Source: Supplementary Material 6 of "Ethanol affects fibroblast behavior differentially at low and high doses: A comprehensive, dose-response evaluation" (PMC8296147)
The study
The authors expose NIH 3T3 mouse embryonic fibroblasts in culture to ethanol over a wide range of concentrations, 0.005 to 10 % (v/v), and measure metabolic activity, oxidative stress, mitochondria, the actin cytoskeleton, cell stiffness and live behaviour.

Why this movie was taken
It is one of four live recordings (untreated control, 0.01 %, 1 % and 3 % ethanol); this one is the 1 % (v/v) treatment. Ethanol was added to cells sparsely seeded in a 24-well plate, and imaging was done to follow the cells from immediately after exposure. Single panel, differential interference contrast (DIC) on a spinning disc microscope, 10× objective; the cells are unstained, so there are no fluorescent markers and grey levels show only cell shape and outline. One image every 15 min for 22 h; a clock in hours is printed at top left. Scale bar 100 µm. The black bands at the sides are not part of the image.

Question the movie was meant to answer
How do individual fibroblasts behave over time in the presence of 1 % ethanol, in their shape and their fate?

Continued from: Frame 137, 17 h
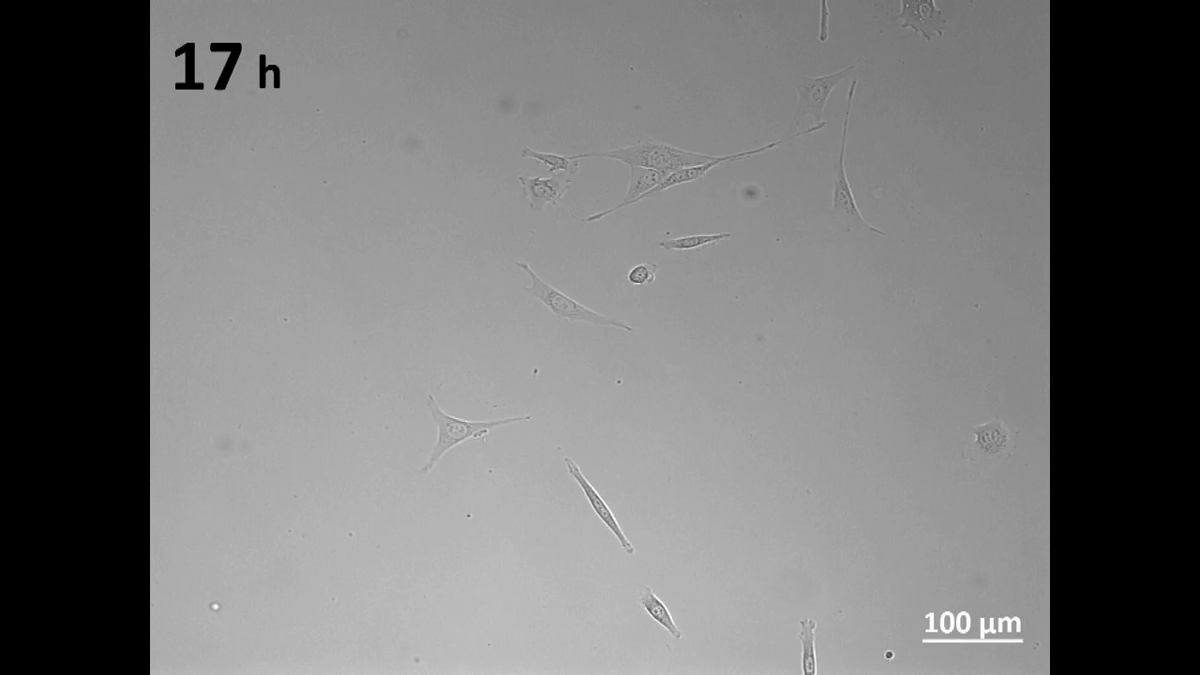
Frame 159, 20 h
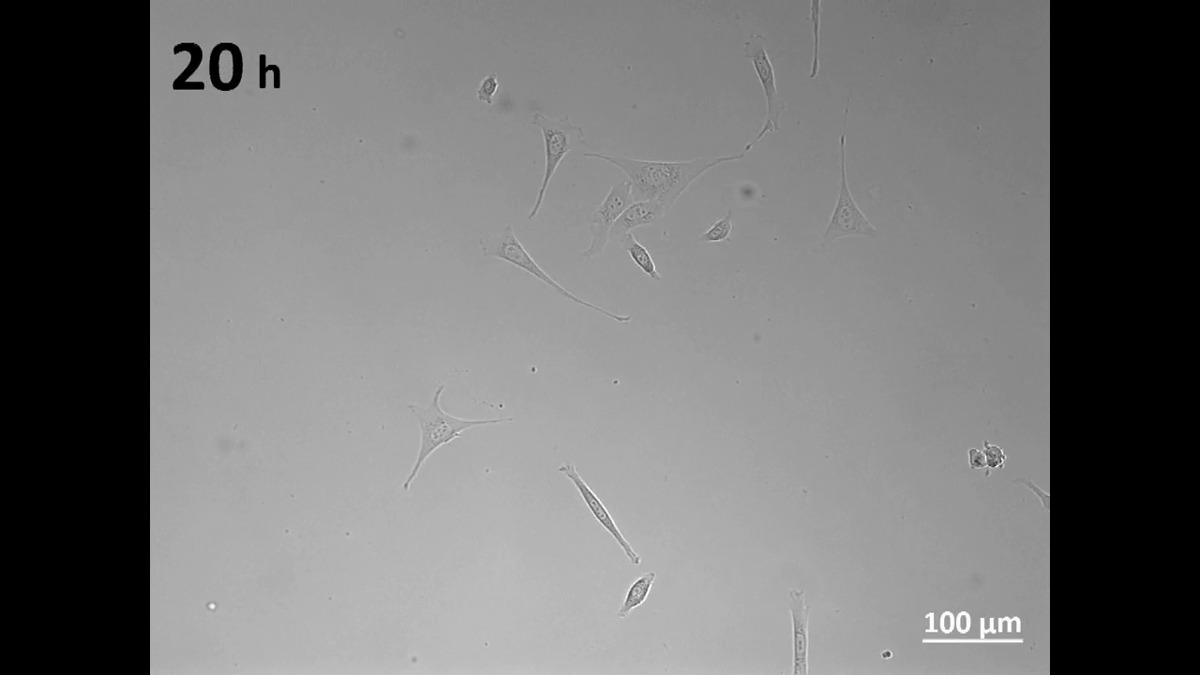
Under 1 % ethanol, the fibroblasts are still attempting division late in the recording. The ragged disc at the right edge contracts into a compact body early in the 20 h clock hour, then becomes two knobbly lobes in contact. Mitotic rounding followed by blebby cytokinesis is likeliest, as in the 16 h division, but apoptotic blebbing remains possible until the lobes respread.

The over-stretched daughter in the upper group recoils. Between 17 and 19 h its body pulls back to about 50 µm, leaving its drawn-out distal strand behind, which a migrating neighbour then touches. Body contraction has probably beaten a tip adhesion that would not let go, and the cell survives the loss.

The former long spindle's daughters part by late 18 h. One forms a broad front and a tail, together about 100 µm long. The other retracts to a compact body and re-extends twice, briefly touching its sister at 20 h before rounding again, so its adhesions probably form but do not hold. The central sisters come together at 18 h, when the spindle-shaped one abruptly shortens. Both then spread side by side, and by 20 h they have parted by about 80 µm. The lagging sphere was therefore delayed in spreading rather than dying.

The lower pair's shorter cell, still only about 45 µm long, reorients without advancing much. Spreading capacity thus varies widely between individual cells.

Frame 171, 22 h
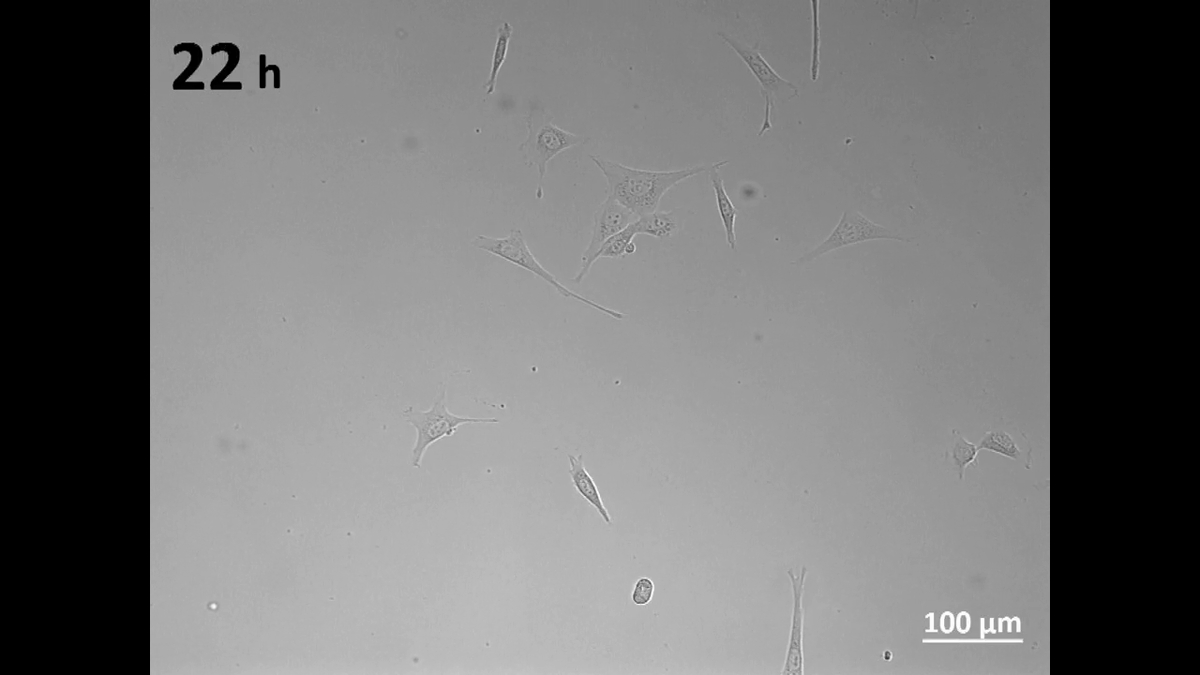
The last fibroblasts to be tested confirm that cells in 1 % ethanol can still divide and respread. The two knobbly lobes at the right edge flatten during the 21 h clock hour into attached daughters with pointed processes, so the earlier blebbing was cytokinesis, not apoptosis.

The lower pair's shorter cell becomes a smooth sphere late in that hour, then a short oval. Unlike its earlier roundings, which kept a visible nucleus and a ragged fringe, this one loses both before the cell lengthens. Mitosis, probably at anaphase, is therefore likeliest about 21 h after its presumed birth, although the recording ends before a furrow forms. Its sister shortens from about 110 to 75 µm.

The unstable daughter near the top stretches to about 100 µm, then shortens to about 70 µm while advancing, so its adhesions now hold better. One central sister elongates to about 85 µm; the other rounds against the upper group, then flattens there, still carrying the captured sphere.

Tails retract as cells repolarize, and no tracked cell clearly dies. Any slowing of migration or division would need comparison with many untreated cells to judge.

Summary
NIH 3T3 fibroblasts balance integrin adhesion, actin protrusion and myosin contraction, and they let go of most adhesions to divide. At 0–1 h in 1 % ethanol, most of the roughly eight cells or pairs were compact, rounded or blebbing, while one elongated cell already crawled. By 4 h most had flattened, and by 6–9 h many were polarized, with fronts and trailing tails. Seven divisions are supported: the lower pair, already two-lobed at the start, then cells at about 3, 5, 8, 15, 16 and 20 h. Cleaving cells were knobbly for a frame at 3, 15, 16 and 20 h and smooth at 5 and 8 h. Most daughters respread within one to a few hours, although some lagged. Between divisions, cells migrated, released tails abruptly, repolarized, and met and parted from neighbours. Thin, pointed cells were common by 17 h, when one had stretched to about 250 µm. At 22 h about 17 cells were visible, partly through division and partly through entry from outside the field. One lower-pair daughter ended as a smooth, lengthening body without a visible nucleus, probably starting an eighth division.

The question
The movie answers clearly for these individual cells and partly for ethanol's effect. In 1 % ethanol, fibroblasts recover from early rounding (0 versus 4 h), become polarized and migrate (9 and 17 h), and divide and respread: the sphere at 4 h cleaves by 5 h into daughters that are spread by 9 h, and the right-hand disc at 17 h gives the attached pair at 22 h. No tracked cell clearly dies, but the lower pair spreads slowly. DIC shows shape, not viability markers. The paper's untreated recording also shows rounding, division and respreading, but its field is more crowded and more of its cells start elongated. With so few cells, this movie cannot show whether division, spreading or migration is slowed.

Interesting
First, rounding reversed within about 4 h. This could be adaptation, ordinary attachment after seeding, or falling exposure, since ethanol evaporates rapidly from multiwell plates (PMC10655227). Many compact cells in the untreated recording also lengthen within 2–4 h, which favours attachment after seeding. Recovery is certain, its cause is not. Measuring ethanol over time, sealing wells and adding ethanol to fully spread cells would separate these.

Second, sisters often differed in respreading: within the lower pair, the central pair (17 h) and the former long spindle's daughters (18–20 h). Unequal inheritance of adhesion components or local substrate differences could explain this. I am fairly sure of the differences, but not that ethanol causes them. Comparing many sister pairs with controls, using paxillin and actin reporters, would test it.

Third, one daughter of the 8 h division stretched to about 250 µm by 17 h, then recoiled to about 50 µm by 19 h and left its distal strand behind. Tip adhesions that fail to disassemble, or contraction stronger than a thinned process can bear, could explain this. I am confident of the stretch and recoil, less of the cause, and one cell cannot tie it to ethanol. Adhesion-turnover and myosin reporters in treated and untreated cells would test it.

